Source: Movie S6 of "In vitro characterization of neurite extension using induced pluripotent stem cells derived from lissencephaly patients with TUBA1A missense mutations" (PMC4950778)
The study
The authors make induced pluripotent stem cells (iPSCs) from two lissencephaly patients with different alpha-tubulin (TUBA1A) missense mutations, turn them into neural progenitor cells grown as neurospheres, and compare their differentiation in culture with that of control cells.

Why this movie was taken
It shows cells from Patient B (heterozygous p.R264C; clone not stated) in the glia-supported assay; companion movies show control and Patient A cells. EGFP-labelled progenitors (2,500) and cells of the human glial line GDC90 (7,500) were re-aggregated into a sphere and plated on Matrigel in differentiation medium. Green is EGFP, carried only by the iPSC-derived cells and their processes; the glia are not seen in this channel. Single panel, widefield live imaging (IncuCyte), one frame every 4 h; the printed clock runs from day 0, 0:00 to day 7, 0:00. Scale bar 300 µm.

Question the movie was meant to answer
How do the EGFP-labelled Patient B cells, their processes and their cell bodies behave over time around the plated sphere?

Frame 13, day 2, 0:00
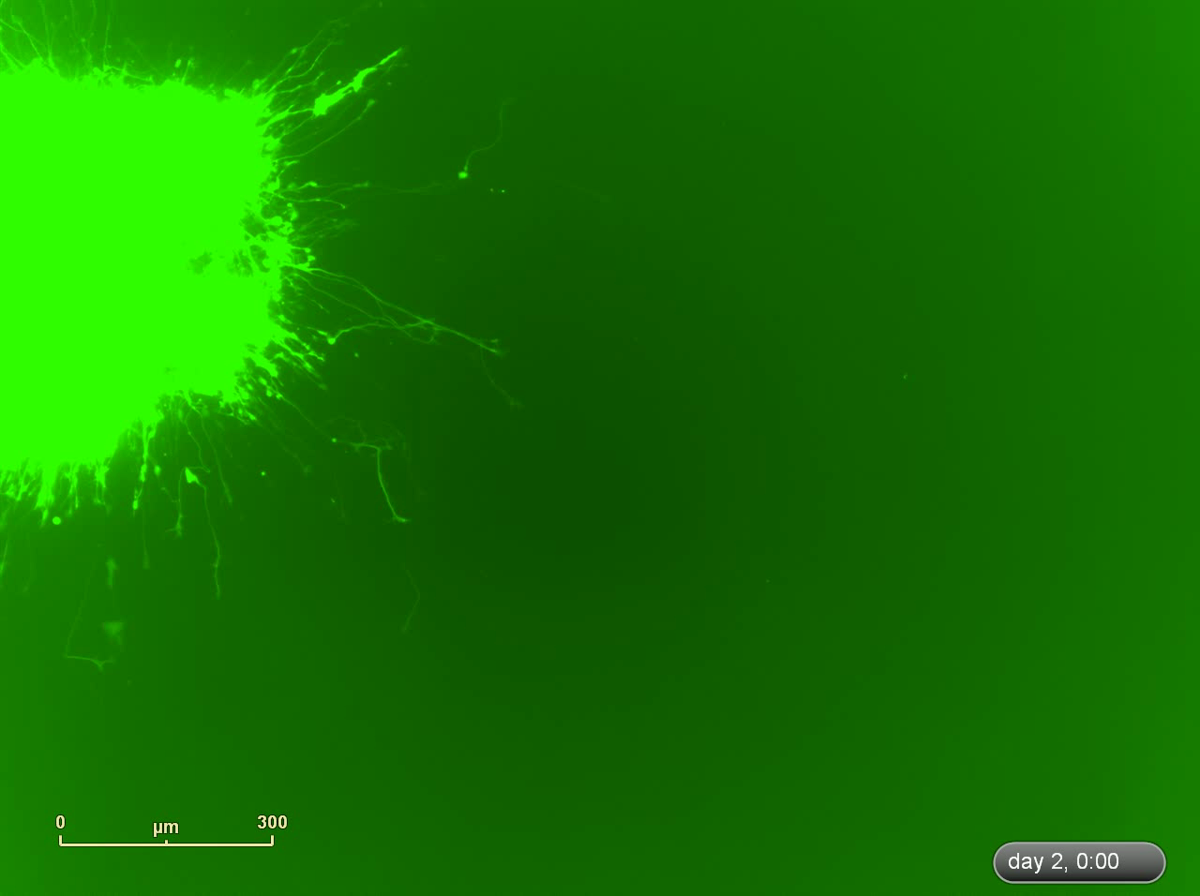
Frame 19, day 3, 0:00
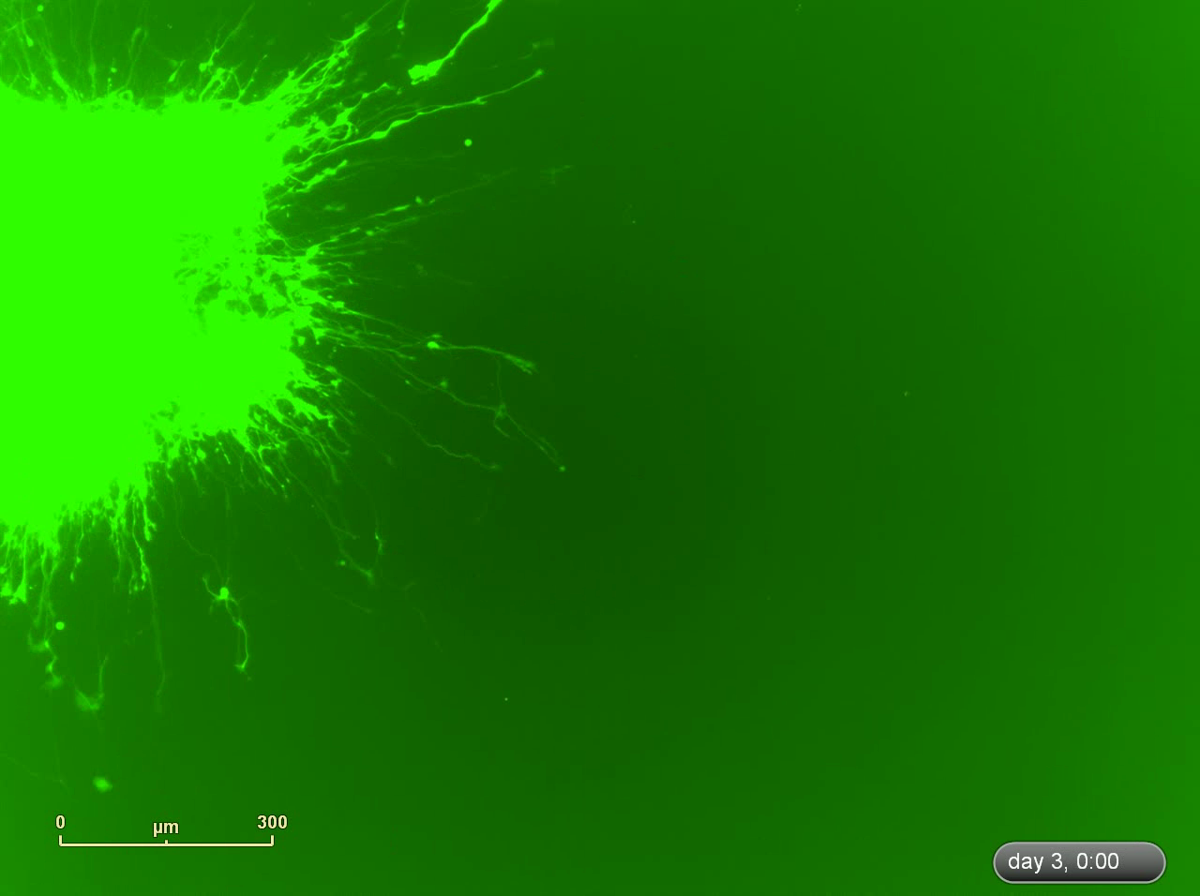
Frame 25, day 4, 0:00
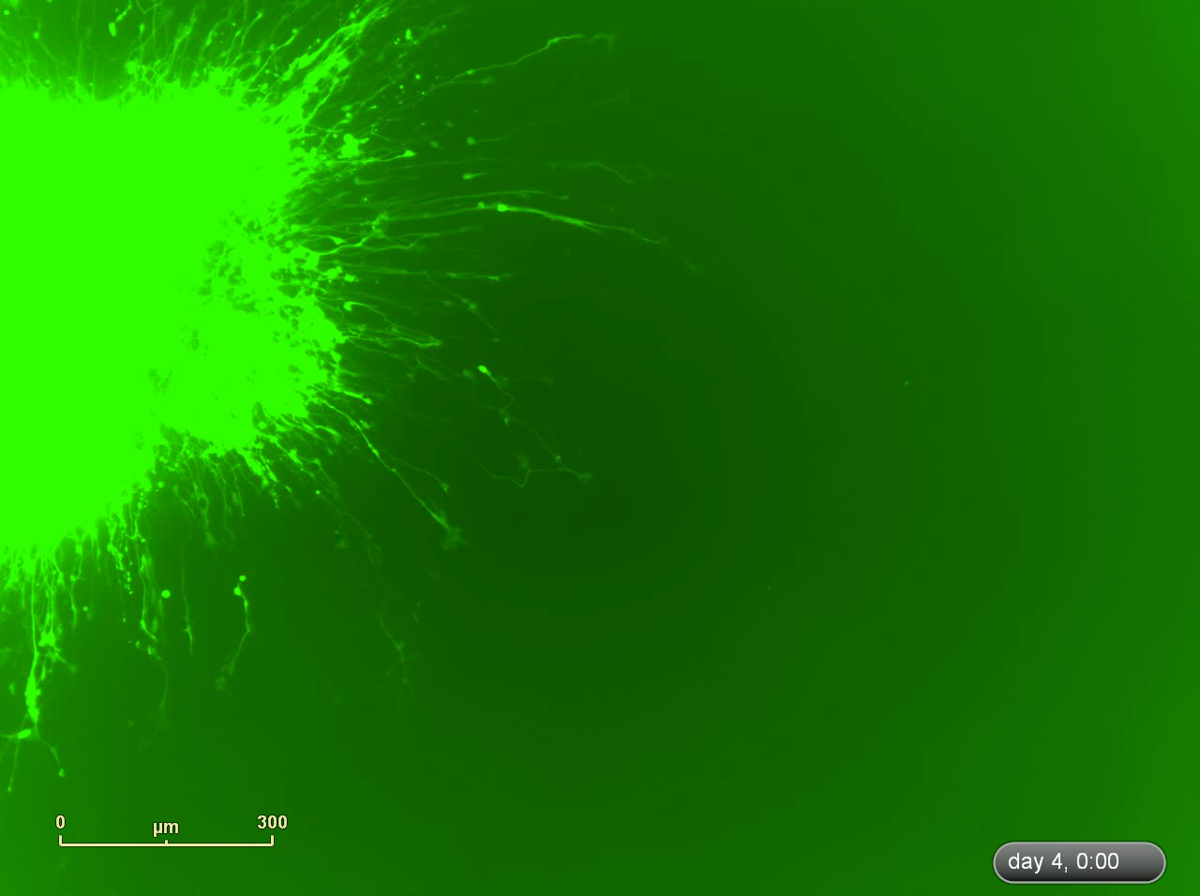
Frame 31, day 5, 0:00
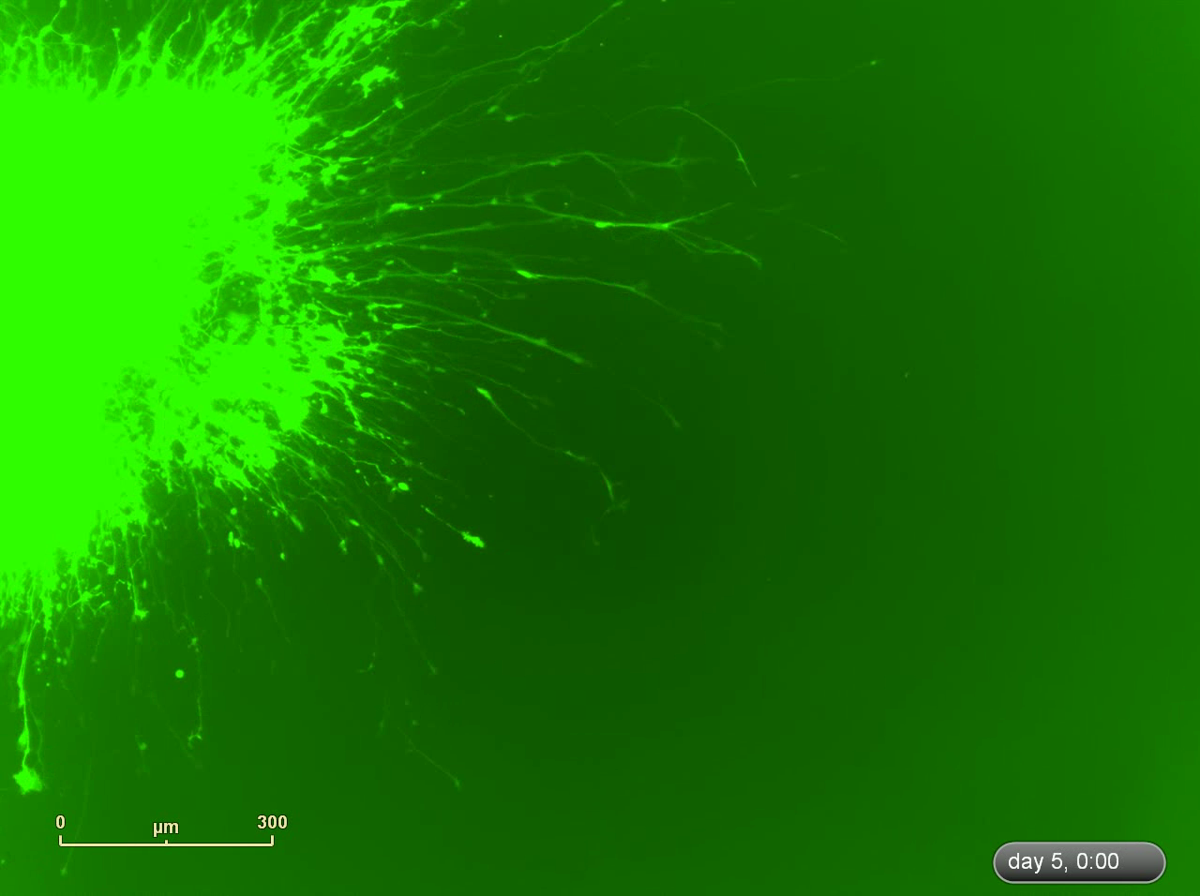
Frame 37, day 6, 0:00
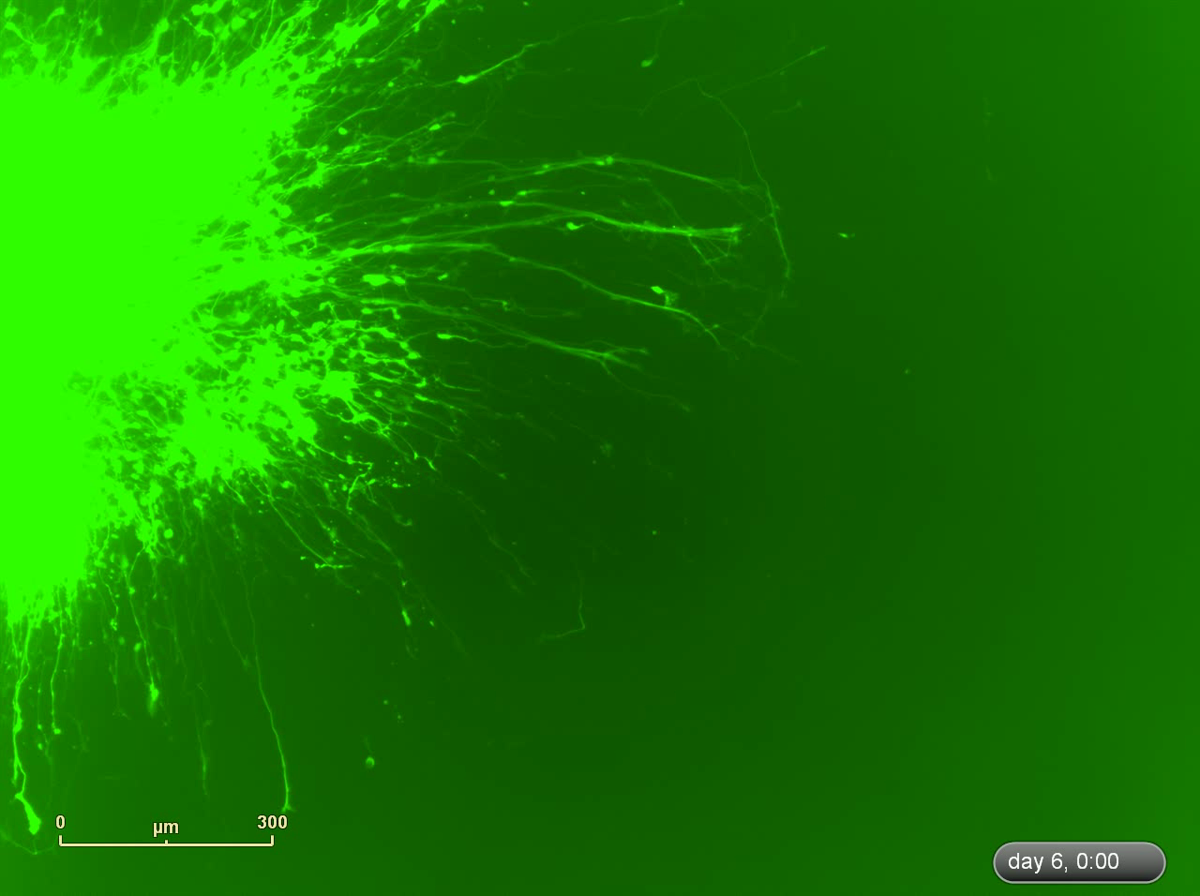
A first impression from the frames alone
An EGFP-poor patch opens inside the aggregate, stays almost fixed for days, then joins a second patch into an arc. Seen: a mottled dark patch appears around frames 11-13, surrounded by labelled tissue. It stays in nearly the same place while the margin advances past it, seems to narrow around frames 21-23 and reopens by frames 26-28. A second patch is visible lower down from about frame 28. By frames 40-43 the two form a broken band separating the solid core from a peripheral meshwork. Inference: random thinning or simple outward spreading should give gaps that move or follow the edge. A fixed patch could be an island of unlabelled GDC90 glia sorted from the neural cells, a local death zone, or a tear between an anchored core and an outward-pulling rim. The background does not explain it, and glial sorting would make the gap a structure rather than a loss.

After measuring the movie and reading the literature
Gaps without labelled cells open in plated neurospheres
As a plated ball of green patient neural cells and unlabelled glia spreads over a week, patches with few or no green cells open behind its edge and grow into a broken band; similar gaps appear in three of the paper's four other movies checked, including controls, so this is probably ordinary loosening of the ball, though what causes or fills the gaps was not tested.

A ball of green Patient B neural progenitors and three times as many unlabelled glia was plated and filmed for a week. The first reader saw a dark patch open inside the green mass, stay put, and join a second patch. The cause cannot be tested here: glia, nuclei and dying cells carry no label.

The patches are real. The aggregate is clipped and the picture jumps vertically, so I registered frames to one speck whose steps match the tissue's (r = 0.96), though over the whole movie speck and tissue part by about 41 pixels. The upper patch appears at frame 11, narrows at 21-23 and reopens by 27, with or without registration. In 16 of 21 frames up to frame 31 it stays within 54 by 81 um, about its own width; the other five mix in other openings, and later frames cannot be judged. The lower patch persists from frame 24 and grows from 419 to 10,059 pixels as the core edge retreats; a hull measure disagrees at frames 42-43, because the band has partly opened outward. Gap pixels are about as dark as glare predicts for an empty hole, but the model was not tested on known dim cells.

The reader's case against simple spreading is weak. The dense edge advances 39 pixels by frame 19 and then stalls, so a still gap is no surprise; the dimmer fringe does keep moving.

Gaps are not special to Patient B. Three of four other movies have them: control with glia from frame 11, Patient A with glia from about frame 30, at the field edge, and control without glia at day 7-8. The second control with glia has none enclosed. These are single fields.

I favour loosening or thinning as green cells move away or cluster, at about 55%. The narrowing and reopening count against steady thinning. Glial islands (25%) remain open: holes without glia show only that glia are not always needed, and those holes came later and looked different. A tear (10%) is weakened, not refuted: rim and core edge separate by about 17 um, within noise. Death was not assayed.

The passages I read mention no gap, yet Fig. 4c shows one and Fig. 4f-g show dark spaces. The nearest paper, PMC8129100, reports neuron-astrocyte sorting in confined cultures. What is left as new is the time course in this assay. Labelled glia and unsaturated confocal stacks would settle what fills the gaps.

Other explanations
(a) Unlabelled GDC90 islands sorted from neural cells, about 25%. Needs a glial channel over the gap: cannot be run. For: glia seeded 3:1 and invisible; neurites cross the gaps, as they cross glia in Fig. 4d; neuron-astrocyte sorting is published (PMC8129100). Against: holes also open in the one glia-free movie (1 of 1), though 6 days later and with a radial border, so possibly by another route; Fig. 4d-e, the only tdTomato panels, show glia among outgrowing neurites and do not show the interior clearly enough to decide. Compatible with thinning: cell loss could expose glia.
(b) Tear between anchored core and outward-pulling rim, about 10%. Texture drift in x was +0.4 px per frame in the rim and -0.1 at the core edge: about 12 px (17 um) of separation over 24 frames, in the direction a tear predicts, but within an IQR of several px. All tiles also drift +0.6 to +2.4 px per frame in y, part of the speck-tissue disagreement. The lower gap's inward growth is not what outward pulling predicts. Weakened, not refuted.
(c) Local death, about 6%. Needs a death reporter: cannot be run. Rounded bright bodies are seen in Patient A and late in the Patient B rim; no debris count was made.
(d) Optics (focus, glare, clipping, dim cells), about 4% as the whole cause. Registration and the halo model argue against it; partial effect on the narrowing at f19-23 is not excluded.

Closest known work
PMC8129100 (opened, passages) is nearest: rat and human neuron-astrocyte 3D cultures contract, cluster and sort, with astrocyte-rich superficial layers. Same: mixed neural and glial aggregates reorganise into neuron-dense and neuron-poor zones. Differs: confined slit cultures with both cell types identified; no enclosed gap behind a spreading edge. PMC13469578 (opened, passages): persistent holes form spontaneously in MDCK monolayers on soft substrates. Same: spontaneous holes. Differs: epithelial monolayer, mostly modelling. PMC4950778 (source, opened) shows such gaps in stills and movies without describing them. Left as new: only the time course of the gaps in this assay. Other hits were seen as titles and openings only, so absence in print is not established.

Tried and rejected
Hull-based gap area: unstable once gaps open to the outside; disagrees with hole filling at f42-43. Unregistered kymographs: sudden changes partly from vertical jitter. "The margin advances past a fixed patch" as proof against thinning: not accepted, because the dense edge advanced 39 px by f19 and then stalled, although the dimmer fringe went on. Patient B-specific effect: not supported, since control (1 of 2 with glia) and Patient A (1 of 1, at the field edge) show gaps. My earlier figures for patch stability (about 40 um sideways, x from 227) were too tight and are corrected to 54 by 81 um. Local texture tracking as a test of tearing: too noisy to decide.

